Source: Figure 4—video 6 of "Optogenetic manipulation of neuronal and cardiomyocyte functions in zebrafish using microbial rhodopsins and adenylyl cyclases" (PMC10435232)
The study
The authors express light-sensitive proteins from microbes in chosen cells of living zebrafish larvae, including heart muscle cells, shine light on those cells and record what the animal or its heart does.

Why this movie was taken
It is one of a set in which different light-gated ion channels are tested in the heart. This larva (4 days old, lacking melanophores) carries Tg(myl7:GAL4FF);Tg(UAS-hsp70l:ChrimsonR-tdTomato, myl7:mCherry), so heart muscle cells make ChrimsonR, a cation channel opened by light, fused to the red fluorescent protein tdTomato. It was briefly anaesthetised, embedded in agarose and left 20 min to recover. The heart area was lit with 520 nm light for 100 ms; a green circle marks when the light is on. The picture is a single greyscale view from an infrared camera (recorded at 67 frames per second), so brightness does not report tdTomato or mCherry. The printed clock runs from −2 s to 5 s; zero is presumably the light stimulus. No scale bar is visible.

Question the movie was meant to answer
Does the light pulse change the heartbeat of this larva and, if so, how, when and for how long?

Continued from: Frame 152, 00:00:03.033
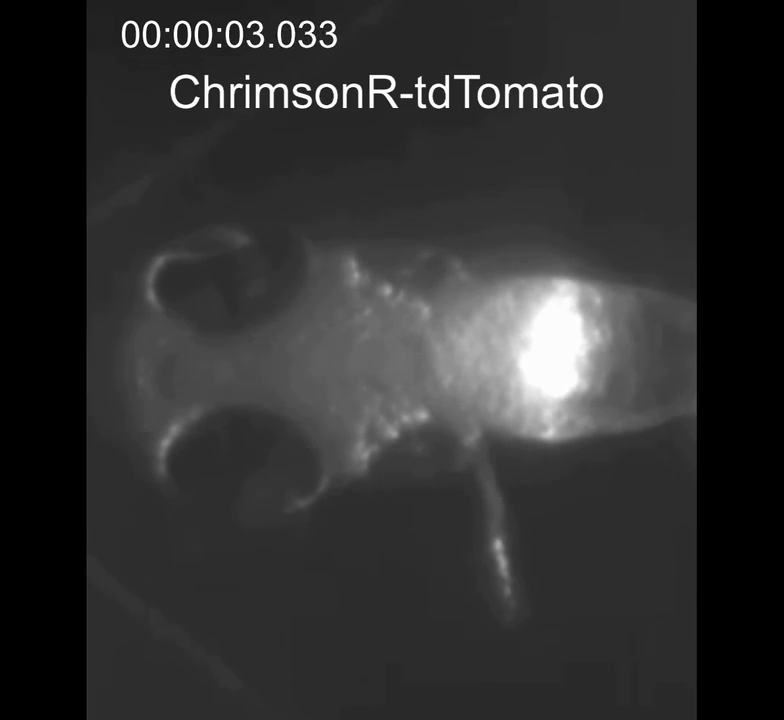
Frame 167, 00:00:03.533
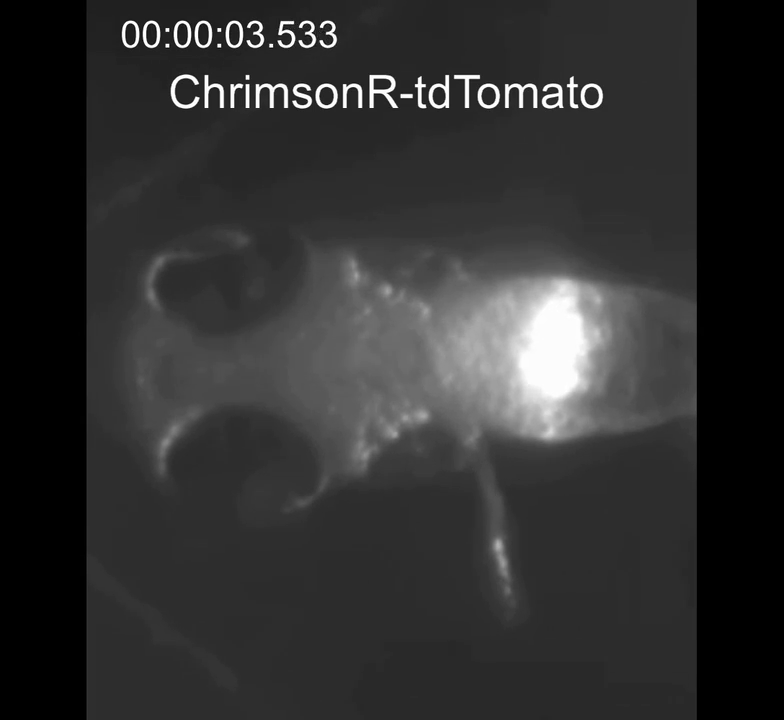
The heart keeps beating at its recovered rate, with beats near 3.23 and 3.53 s. The rounded area that becomes clearer at the end of this interval is the second of these beats: the front of the heart area brightens as the crescent against the yolk does. Between the beats the crescent darkens and the middle of the heart area brightens, as in every earlier cycle.

ChrimsonR current should be long gone, so the heart's own pacemaker sets the rhythm. No late pause or extra beat follows the pulse here. The yolk border, eyes and fin hold their positions, so there is still no delayed skeletal-muscle response.

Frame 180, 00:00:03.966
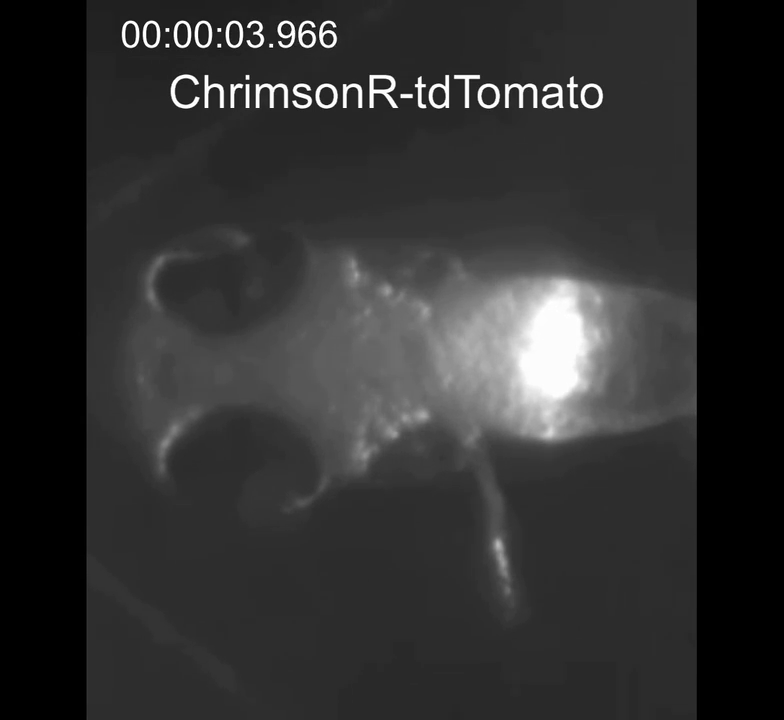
The heart goes through a further cycle on time. The beat that peaked at 3.53 s fades, the crescent against the yolk is dark around 3.67–3.73 s, another beat brightens it near 3.82 s, and it is darkening again by 3.97 s. The two dark phases about 0.3 s apart are thus the between-beats state on either side of one beat, at the same rate as before the light.

The front of the heart area flashes with the beat while the middle darkens, so several parts of the heart change in a fixed order. That is what a contracting heart should do, and it would not be expected of random flicker.

The yolk border, gill-region cells, eyes and fin hold their positions, so skeletal muscle remains quiet and body movement does not account for the tone change.

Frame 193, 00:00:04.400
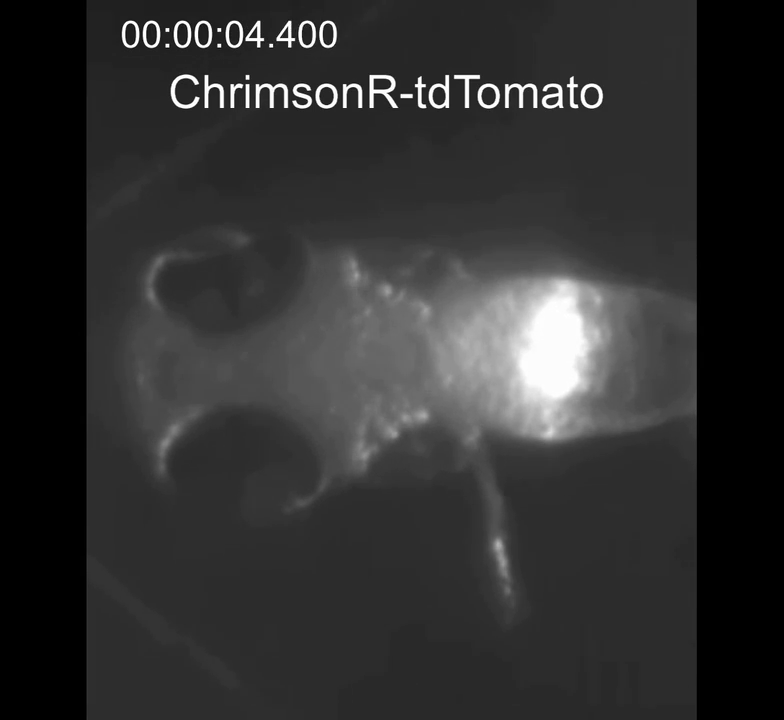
The heart stays in step, beating near 4.12 s and again near 4.40 s. The crescent against the yolk is dark just before each beat, around 4.03 s and again at 4.27–4.33 s, while the middle of the heart area is bright. The rounded patch that becomes more distinct by 4.40 s is the second beat, when the front of the heart area brightens.

The myocardium should long since have been free of ChrimsonR current, and its pacemaker is driving it at about the baseline rate. The yolk border, gill-region cells, eyes and fin keep their positions, which means skeletal muscle is still quiet.

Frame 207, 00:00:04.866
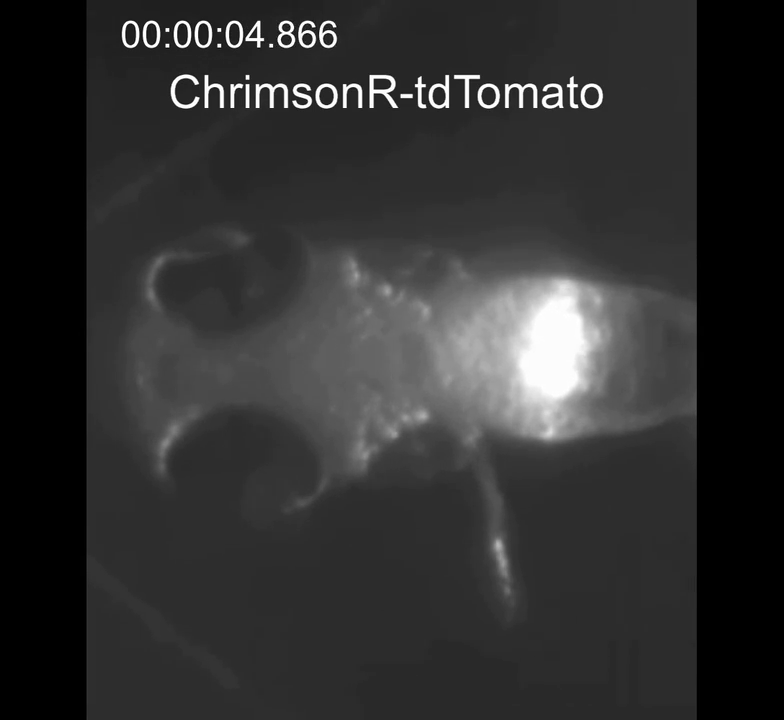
The heart is still beating regularly near the end of the recording. The beat that peaked near 4.40 s fades, the crescent against the yolk is dark near 4.57 s, the front of the heart area and the crescent brighten again at about 4.70 s, and the crescent is dark once more by 4.87 s. The spacing of about 0.3 s, roughly 200 beats a minute, matches the pacemaker-driven rate before the light.

Against that rhythm, the effect of the pulse was a single long interval just after it, with no sign of later slowing, acceleration or dropped beats.

The fin, eyes and yolk border stay still, so body movement does not explain the change.

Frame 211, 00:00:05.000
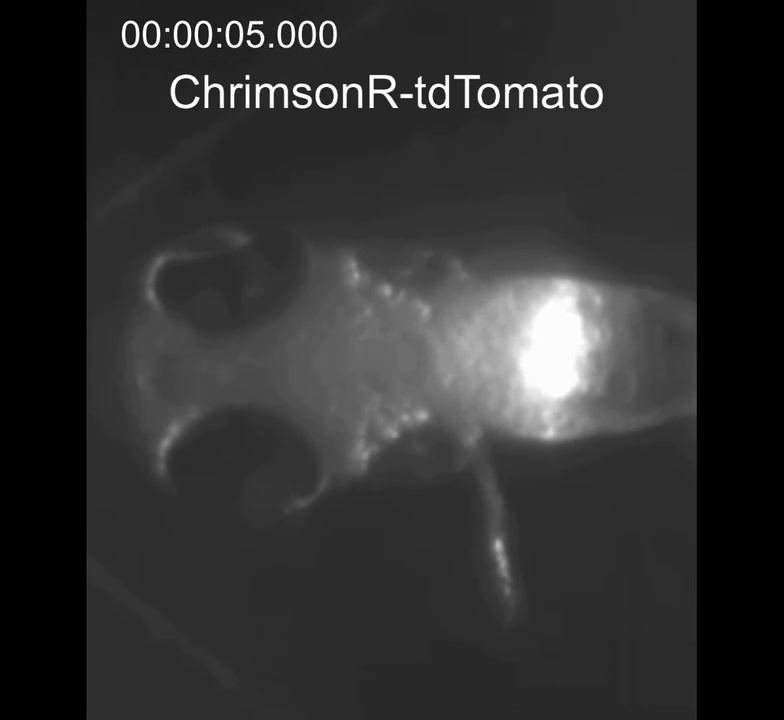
The heart begins one more beat as the recording ends. The crescent against the yolk stays dark to about 4.93 s and brightens by 5.00 s, when the front of the heart area stands out again, about 0.3 s after the beat near 4.70 s. The pacemaker is therefore still driving the heart at its usual rate 4.9 s after light-off.

Between the first beat after the pulse and this last one there are 15 intervals averaging 0.29 s, the same as before the light to within the timing of single frames. ChrimsonR current would have ended within a fraction of a second of the pulse, and its visible effect, one missed beat, was quickly and fully reversed.

The fin, eyes and yolk border stay still, so the larva showed no visible body response to the flash at any point.

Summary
In this larva the heart beats regularly under its own pacemaker, about 3.4 times a second, as a faint exchange of brightness in the midline ahead of the yolk. At each beat the front of the heart area and a crescent against the yolk brighten together while the tissue between darkens; then the contrast reverses. Before the light, beats come about every 0.29 s, the last near −0.05 s. Myocardial cells also carry ChrimsonR, so the 100 ms pulse, on at 0 s and off by 0.133 s, should let cations in and depolarise them just after that beat.

No early beat follows. The beat due near 0.24 s does not appear, and the heart rests until it beats again at 0.53–0.57 s. From then to 5 s it beats every 0.29–0.30 s with no further gap. The eyes, fin and yolk border stay in place throughout.

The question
Yes: the light pulse is followed by a brief pause. The interval across the pulse is about 0.63 s, against 0.27–0.33 s for every other interval in the movie, so one beat is lost. The heart resumes about 0.45 s after light-off, and its rate afterwards (3.4 a second) is essentially the rate before (3.4–3.5 a second). In companion movies the heart also pauses, until about 0.5 s with the cation channel GtCCR4 and about 1 s with the anion channel GtACR1. The cause is not visible here. Channels or muscle still inactivated or refractory after added depolarisation would fit, and ChrimsonR is known to make the larval heart contract during longer light (PMC10435233). This is one trial without an opsin-negative control, so chance and a direct effect of light are not excluded by this movie alone.

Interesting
1. At 0.20–0.23 s the heart begins the step that normally precedes a beat but does not complete it. This may be an atrial contraction that the ventricle did not follow. Confidence is low because the chambers are unresolved; separate atrial and ventricular calcium or wall traces would show an atrial signal without a ventricular one if so.

2. Beating returns a little over two cycles after the last beat, close to when the second beat was due. The pacemaker may have kept its own time, with only a small delay, while the muscle failed once. Confidence is low from one trial; pulses given at many phases of the cycle should leave the timing of later beats nearly unchanged if so, and shift it if the pacemaker is reset.

3. The first beat after the pause gives the strongest crescent change of the movie. Extra filling during the pause could make the next contraction larger. Confidence is low because brightness is not volume; measuring ventricular diameter before and during that beat would test it.

